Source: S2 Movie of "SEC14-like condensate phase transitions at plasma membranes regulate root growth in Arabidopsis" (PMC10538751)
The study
The authors study SFH8, a SEC14-like lipid-transfer protein of Arabidopsis thaliana, in root cells. They ask how it is arranged at the plasma membrane and how this relates to a complex of the protease separase (ESP) and KIN7 kinesins.

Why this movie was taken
It is one of several movies of SFH8 at the plasma membrane, made by total internal reflection fluorescence microscopy (TIRFM), which lights only a shallow layer at the cell surface. The frames are one greyscale panel, with brightness reporting the tagged protein. The caption does not name the line; from the text it is most likely SFH8-mNeon under its own promoter, in the root epidermis (transition zone to distal meristem) of seedlings 3 to 5 days after germination. No drug treatment is mentioned. The methods give 100 ms intervals for time-lapse TIRFM, but the timing of this file is not stated and about half its frames are repeats. Movies were corrected for bleaching and smoothed. No clock, labels or scale bar are seen in the frames supplied.

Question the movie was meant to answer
How is the SFH8 signal distributed at the plasma membrane, and how, if at all, does it change position or shape over time?

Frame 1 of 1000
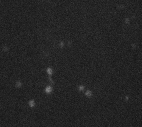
SFH8 sits at the inner face of the root cell's plasma membrane, gathered into separate patches rather than spread evenly: about ten spots stand out from a dim, nearly featureless background, assuming the signal is SFH8-mNeon. In other work, SEC14-like proteins take up phospholipids in a hydrophobic pocket and are thought to help lipid kinases make phosphoinositides, the lipids that give a membrane domain its identity and recruit proteins. SFH8 could therefore mark or build such domains, and its link to separase and KIN7 kinesins would bring a protease and microtubule-binding motors to the same surface. The movie asks whether these assemblies stay put, diffuse, exchange protein with the cytosol or change shape.

The patches differ in brightness, which probably reflects how many SFH8 molecules each holds, although depth in the thin TIRF layer also matters. Two of the brighter ones lie close together, with a faint, thin strand running from one toward the other. That strand could be SFH8 in an elongated assembly, a membrane tubule, or protein lying along a cytoskeletal track. Two others nearly touch, but a single frame cannot say whether they are joining, separating or simply neighbours, or whether any spot is a vesicle just beneath the membrane.

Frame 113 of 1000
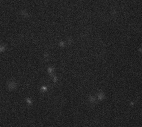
SFH8 assemblies are mobile and change shape, but not all alike. The nearly touching pair travels the farthest, its members swinging around each other while the gap opens and narrows again; they stay distinct, so there is no sign of fusion. The patch near the centre of the field barely moves, which argues against the whole cell or stage sliding. Uneven mobility would fit some assemblies being anchored, perhaps to cytoskeleton or cell wall, and others being carried or diffusing.

The patch with the strand first becomes a compact, elongated body, then puts out a faint tail again that ends as a small separate-looking lobe. The strand therefore probably belongs to this patch rather than bridging to its neighbour, which moves away. It could be a flexible SFH8 filament or a membrane tubule.

Late on, the pair dims and blurs, and the tailed patch dims too. Retreat deeper into the TIRF layer is a likely cause of the blurring, though SFH8 release into the cytosol remains possible.

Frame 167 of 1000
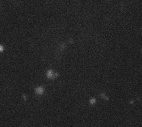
SFH8 assemblies outlast a partial, uneven loss of signal: most fade gradually to a low point near frame 140, then several return close to their former positions, three of them about three times brighter than before. The mobile pair drops to roughly a quarter or a third of its signal, whereas the tailed assembly keeps nearly all of its own. Synchronous release and rebinding at the same sites is unlikely, so the membrane probably moved or tilted within the TIRF layer and came back. This makes depth or focus a likely part of the earlier dimming too, and patch brightness a poor measure of SFH8 content here.

A large diffuse body flares beyond the tailed assembly as the others approach their low point, then disappears within about 15 frames. It may be a deeper vesicle passing close to the surface. The diffuse body at the left fades steadily through the interval and does not return, while the central patch stays faint as others brighten.

The tailed assembly changes shape, its main body and lobe drawing closer and the lobe swinging to its side. In the mobile pair, one member is now compact and the other a short filament, still separate. That favours flexible SFH8 assemblies, though defocus can also alter apparent shape.

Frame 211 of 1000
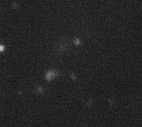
SFH8 assemblies now brighten and fade independently of one another, so a single focus shift no longer explains everything. The patch at the left edge stays bright and nearly in place, while the mobile pair and a patch to their right fade gradually; the last is lost from view. The tailed assembly's near neighbour dims, then partly recovers as a smaller spot. Local membrane undulation or tilt remains plausible, but SFH8 loss from individual patches could contribute.

A compact spot brightens quickly late in the interval, beside the diffuse central patch. A very faint spot lay nearby earlier, so this is probably an assembly moving closer to the surface, although vesicle arrival or local SFH8 recruitment would look similar.

The tailed assembly broadens until its lobe is only a shoulder. A small spot comes into view near it from about frame 185, already separated by a dark gap while the lobe is still attached, and moves off along a curved path. It is therefore more likely an independent assembly rising into view than a fragment shed by the lobe. The mobile pair's members move farther apart, supporting the view that they are independent assemblies.

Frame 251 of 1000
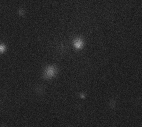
SFH8 assemblies at this surface behave in two ways: some flicker in place while others travel. The compact spot beside the diffuse central patch dims, recovers, dims again and ends brighter and broader, all at nearly the same site. An anchored assembly moving up and down in the TIRF layer is the simplest explanation, although repeated SFH8 recruitment to a persistent membrane site would look alike.

The small spot beside the tailed assembly brightens sharply, then fades as it moves steadily away, toward a faint spot that probably belongs to the mobile pair. The gap narrows until only one spot is clear, but its position fits the traveller continuing while the other fades, so fusion is not shown. Steady one-way movement, with the left-edge patch almost still, could mean cytoskeletal transport or a carried vesicle, though diffusion is not excluded.

The tailed assembly loses its shoulder and becomes a broad, rounded, blurred body. Compaction or defocus could explain this; no filament is resolved now.

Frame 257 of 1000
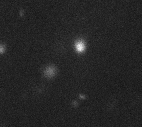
SFH8 signal rises sharply at one site while its neighbours stay flat or dim slightly. The compact assembly beside the central patch brightens with each new image, its total signal more than doubling at an almost unchanged width, and drifts by over a third of its half-maximum width away from that patch, which is now almost lost. The left-edge patch and the rounded, formerly tailed assembly do not brighten, so a field-wide focus shift cannot explain the rise. The assembly is probably moving closer to the cell surface along a slanted path, though SFH8 recruitment would look similar. The signal stays concentrated rather than spreading outward and fading, so nothing here suggests a vesicle emptying into the membrane. The drift weakens my earlier reading that this assembly is tightly anchored.

A second faint spot appears beside the small traveller and persists, with a gap between them. This fits the faded spot coming back into view, and so argues further against fusion, but a new arrival or a split is not excluded.

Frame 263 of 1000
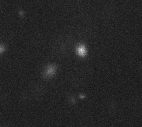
The bright SFH8 assembly passes its peak and begins to fade while still moving. It barely shifts at first, then moves by nearly half its half-maximum width toward the small traveller in the rest of the interval, and its total signal falls by about 30 per cent before levelling off. It stays compact as it fades, without a widening halo, so SFH8 is probably not spreading out into the surrounding membrane. A slight retreat from the cell surface is the simplest explanation, though release of SFH8 into the cytosol would look similar. The left-edge patch stays in place, so this drift belongs to the assembly rather than to the whole cell.

The small traveller has now almost stopped, which fits stop-and-go transport or temporary tethering better than continuous carriage. Its faint companion shifts sideways around it, keeping a similar spacing while fading and blurring. Their separate movement favours two independent assemblies, with no sign of fusion.

The formerly tailed assembly looks slightly elongated again, but it is too dim and blurred to show that a filament has re-formed.

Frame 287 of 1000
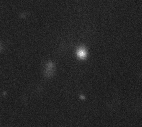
SFH8 assemblies part ways in this interval: one is held near the surface while most others sink from view or lose protein. The bright assembly dips slightly, then recovers while its drift slows almost to a stop, so the fade I reported was a fluctuation rather than the start of its loss. Over the same period the left-edge patch fades steadily, probably by retreating from the surface or slipping out of the field, though SFH8 release is possible.

The formerly tailed assembly stretches into a slanted, elongated body, then shortens and turns more upright while dimming. Reorientation without a move to a new site suggests a flexible body, perhaps a filament or tubule held at one place, but blur hides any true filament.

The small traveller stays put while its companion blurs and disappears without reaching it, again giving no sign of fusion. A tiny spot emerges near the left edge, probably an assembly rising or newly arriving.

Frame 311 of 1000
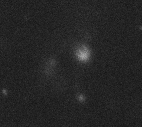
The bright SFH8 assembly gives up its compact form, becoming roughly 40 per cent wider while its peak dims, mostly in the second half of the interval. It stays round and nearly in place. Its total signal does not fall and even rises slightly, so the dimmer peak is not loss of SFH8 from the lit layer: the same signal is spread over a wider area.

Defocus is the likeliest cause, since the formerly tailed assembly also blurs and the small traveller softens at the end without leaving its site. Sinking deeper would be expected to lower the total as well. Real swelling of the assembly, or limited lateral spread of SFH8 in the membrane, would also conserve signal, so spreading is less firmly excluded than before. The formerly tailed assembly does fade.

The tiny spot near the left edge does the opposite, brightening and sharpening into a short, slightly elongated body, and another spot comes into view at the right edge. Such opposite changes would fit assemblies at different depths, or a tilting surface, so some of these bodies may be vesicles beneath the membrane. The left-edge patch is no longer visible, and no assemblies join or split.

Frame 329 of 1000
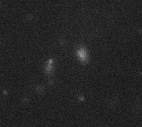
The formerly tailed SFH8 assembly regains an elongated form, so its rounded phase did not mean a lasting collapse. It firms up slowly into a slanted body, then late in the interval turns more upright and shows a small, bright head with a dimmer body trailing from it. A flexible filament or tubule with one end nearest the surface would look like this, but so would a compact spot overlying a blurred one. A faint patch beyond the tail has no clear connection to it.

The bright assembly narrows to an oval in place. SFH8 that had spread into the membrane would be unlikely to gather again so quickly, which favours defocus for the earlier widening. Its peak does not rise as it narrows, however, so total signal falls, through retreat from the surface or SFH8 loss.

The small traveller dims, then partly recovers at its site, and several faint patches emerge, while the left- and right-edge spots weaken. A tilting or undulating surface probably explains this mix.

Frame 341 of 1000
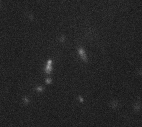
SFH8 assemblies sharpen together on one side of this surface, probably because that stretch of membrane is moving into better focus. The formerly tailed assembly brightens steadily in place, and the dim body behind its head resolves into a firm, short rod with a knobbly outline. This supports one elongated filament or tubule over a compact spot overlying a blurred one, though closely packed puncta would look similar.

The faint patch beyond it gathers into a distinct spot, with another sharpening farther along and a weaker one beyond. The rod and spots form a curved row, as they might along a shared cytoskeletal track or a partly visible filament, but chance alignment is possible and gaps remain.

The bright assembly narrows to a slanted streak, fastest at the end, while its peak falls. Refocusing alone should raise the peak, so it has probably also lost SFH8 or retreated from the surface. The left-edge spot fades abruptly midway, so focus does not account for everything.

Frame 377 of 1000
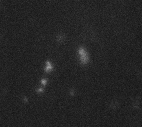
The SFH8 assemblies on this stretch of membrane rearrange individually. The bright assembly stays a narrow streak at first, then swells steadily in both width and length from mid-interval until it is a broad oval. Its peak hardly falls, so total signal rises. Simple blurring would not do that, so more SFH8 has probably come near the surface or been recruited, which weakens my suggestion that this assembly had lost protein for good.

The rod shortens at its site and its base broadens into two lobes, giving a forked outline. A bending or folding filament would do this, as would closely packed puncta shifting against one another.

The spot next to the rod brightens and drifts toward its neighbour in the row until they nearly touch, joined by a faint bridge. They remain distinct, so fusion is not shown, and their changing spacing argues against one rigid filament. The small traveller fades almost completely while moving off again toward this row, consistent with stop-and-go movement, although its faintness leaves its identity uncertain.

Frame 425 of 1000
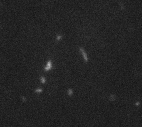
The bright SFH8 assembly now reads clearly as a filament, one of the best-resolved elongated bodies so far. The broad oval narrows steeply at the start of the interval, is a thin, slightly curved streak by mid-interval, and then keeps its site, tilt and roughly its length. A diffuse patch nearby and a spot near the right edge also tighten, so better focus probably explains part of the narrowing. Yet the streak's peak stays no brighter than the oval's, so its total signal drops, through retreat from the surface or SFH8 loss. The swelling I linked to extra SFH8 was therefore reversible and needs no lasting recruitment. A thin membrane tubule remains possible.

The rod's two lobes re-form as a bright head with an angled foot, holding one site. The nearly touching spots separate and their bridge disappears, so they did not fuse; one flattens into a short bar. The small traveller brightens late and shifts only slightly toward the row.

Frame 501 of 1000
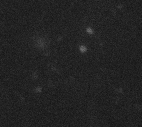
The streak-like SFH8 filament fades slowly through most of the interval, then shortens between about frames 480 and 490 into a compact spot at its upper end, which brightens by frame 499. The change spans several consecutive images, so it is gradual at this sampling. Compaction of the filament, tilting until only one end is lit, or replacement by another assembly would all fit.

The elongated assembly with the angled foot now resolves into two bodies: its notch deepens over most of the interval, until a slanted head and a flat foot are nearly separated by a dim gap. This could be a filament or tubule breaking, but two adjacent assemblies sharpening into focus would look similar, so my preference for a single rod is weakened. The small traveller fades before the end of the interval.

Between frames 499 and 501, exactly halfway through the file, both bodies and most of their row vanish in one step, while a broad haze and a second bright spot appear. The background level drops at the same moment and stays lower, and no other step in the movie changes the whole field so much. This is probably a gap or join in the recording, so the loss and the new arrivals say nothing reliable about SFH8 release or speed. Several sites stay occupied across it, including the compact spot, which suggests the same patch of cell seen again.

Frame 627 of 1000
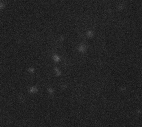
Two SFH8 assemblies travel in this interval while several others hold their sites. The haze briefly sharpens into an upright, two-lobed body and then blurs again, so it was probably an assembly lying deeper or out of focus. A diffuse patch at the same place then brightens, dims as it sets off, and tightens into a compact spot beside a short, elongated body that has barely moved. Its path is continuous, about three of its own widths long and mostly covered after frame 590, so one assembly moved; this is not one spot fading while another appears. Cytoskeletal transport or a carried vesicle would fit. A gap remains, so docking or fusion is not shown.

A second spot comes into view lower in the field, brightens and broadens, then sets off at about frame 545. It smears out as it covers about three widths in some 20 frames, and sharpens again at a new site before fading. The run with a pause at each end resembles transport between tethering points, although diffusion or a vesicle moving in depth is not excluded.

The two bright spots stay near their sites, apart from an early shift of the upper one, and end dim and blurred, probably through retreat from the surface, though SFH8 loss is possible.

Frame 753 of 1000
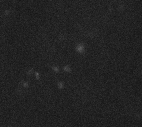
SFH8 assemblies travel past fixed neighbours, and this interval shows close contact without clear fusion. The compact traveller brightens, then slants past the short, elongated body until the two touch. The body remains a distinct peak throughout, while the traveller fades to a blurred smear beside it and then sharpens again on the far side. The smear and the later spot lie along the traveller's earlier heading, so it most likely passed alongside, though its signal is very weak around frames 715–725 and brief docking is not excluded. The large diffuse assembly blurs and sharpens at the same moment without leaving its site, which makes defocus a likely part of the traveller's temporary loss.

A second assembly, lower in this group, brightens as it creeps off, then from about frame 663 runs faster, fading as it goes, and stops by about frame 693. It can be followed through its dim phase to the stopping place, where it stays and later sharpens into a short body. Run-then-stop movement beside an almost stationary assembly fits cytoskeletal transport with tethering, or a carried vesicle, better than whole-cell drift. Nothing here identifies a KIN7 motor.

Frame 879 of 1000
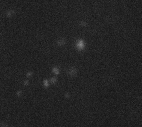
Two SFH8 assemblies converge from opposite sides, which rules out sliding of the whole cell as the cause. The lower one drifts steadily back toward the central short body, while a small assembly to its left hardly moves at first, then fades and heads toward it, with a sharp brightening and its longest sampled step late on. They end nearly touching but still as two peaks, so fusion is not shown. Separate tracks, or antiparallel microtubules in one bundle, could carry them toward each other, though diffusion or membrane flow remains possible.

The central short body stays near its site, probably tethered, as its right-hand neighbour blurs and edges away. The large assembly brightens and widens early, then tightens while remaining bright. That early rise in total signal suggests approach to the surface or SFH8 recruitment, not refocusing alone. The three spots on the left mostly flicker near their old sites, supporting a mix of anchored and mobile assemblies.

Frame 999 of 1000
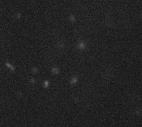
Converging SFH8 assemblies can touch, pass and part. The pair overlaps briefly as one slanted body at about frame 900, then separates into two peaks stacked one above the other, which argues against lasting fusion. The one that came from the left keeps to the contact site and ends compact. The one that came from the right moves over its end and continues leftward, pausing before a second run after about frame 957. It dims during that run, then partly recovers as a spot farther left, and can be followed there step by step. The gradual change of positions makes a swap while overlapped unlikely. Passing alongside a tethered neighbour fits best.

The central body's right-hand neighbour drifts steadily away and sharpens, so its earlier blurring was probably defocus rather than SFH8 loss. The large assembly dims late without moving, through retreat from the surface or loss of protein.

A slanted rod appears near the left edge, shortens and blurs to a spot, then sharpens again. It could be a filament or a tubule moving in depth. The movie thus shows discrete, shape-changing SFH8 assemblies, some held in place and some mobile, but it does not identify what moves them.

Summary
SFH8, probably SFH8-mNeon, gathers at the root cell surface in separate assemblies above a dim background. In other work, SEC14-like proteins are thought to support phosphoinositide production (PMC10225987), so these assemblies could mark or build lipid domains, but the movie does not test this. Times are frame numbers because the real interval is unknown.

At frame 1 there are about ten patches, one with a thin strand. A nearly touching pair swings around each other by frame 113 while the central patch hardly moves. Most assemblies fade unevenly toward frame 140, then several return near their old sites, probably after a depth or focus shift.

Between frames 249 and 425, one assembly changes most. It brightens sharply, drifts and is nearly round (257–297), widens without losing total signal (about 317), becomes oval (329) and, after one swelling (377), is a thin streak about three times longer than wide (393–465), holding its site. By then its signal is only about a fifth of its peak. Its neighbour goes from rounded to rod-like (341). The field changes abruptly between frames 499 and 501, probably a gap or join in the recording. From 501 to 999, mobile assemblies run, pause and pass near-stationary neighbours, and a slanted rod is present at the end.

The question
The movie answers partly. It shows clearly that the detected SFH8 signal is discontinuous, in discrete patches (frames 1, 251, 999). Position differs between assemblies: some flicker near one site while others travel (about 185–251, 545–567 and 590–975), and two converge from opposite sides by 879. Shapes vary between compact and elongated, with the best rods or streaks at 341, 425 and 999, and one round body can be followed into a streak.

Whether these are true filaments, membrane tubules or closely spaced puncta is unresolved, and depth or focus explains part of the apparent change. No fusion is demonstrated. With no second label, calibrated timing or perturbation, the movie cannot show involvement of separase or KIN7, or exclude vesicles beneath the membrane.

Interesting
1. Some assemblies run, pause and pass fixed neighbours (501–999); one stops for about 100 frames and then moves partly back. This could mean cytoskeletal transport with tethering, or confined diffusion. I am fairly sure mobility differs, but unsure of the cause. Image SFH8 with microtubule and actin markers, track it after oryzalin or latrunculin B, and compare *kin7* mutants.

2. Assemblies touch and then separate (about 700–740 and 895–925). Lack of lasting fusion could mean solid-like, membrane-bounded or vertically separated bodies. Confidence is moderate: paths can be followed through contact, but one traveller is very dim there. Photoconvert one assembly and follow whether label is exchanged, and add a membrane marker.

3. The bright assembly drifts while round but holds its site once it is a streak (257–465), and its signal falls about fivefold. A mobile cluster settling into a filament, with loss of SFH8, is possible, but movement or tilt in depth is at least as likely: it swelled and narrowed again (361–393) and had shortened to a spot by 499. Confidence is low. Use multi-angle TIRF with a reference membrane dye, plus FRAP of single assemblies, and phosphoinositide sensors to see whether lipid changes accompany it.

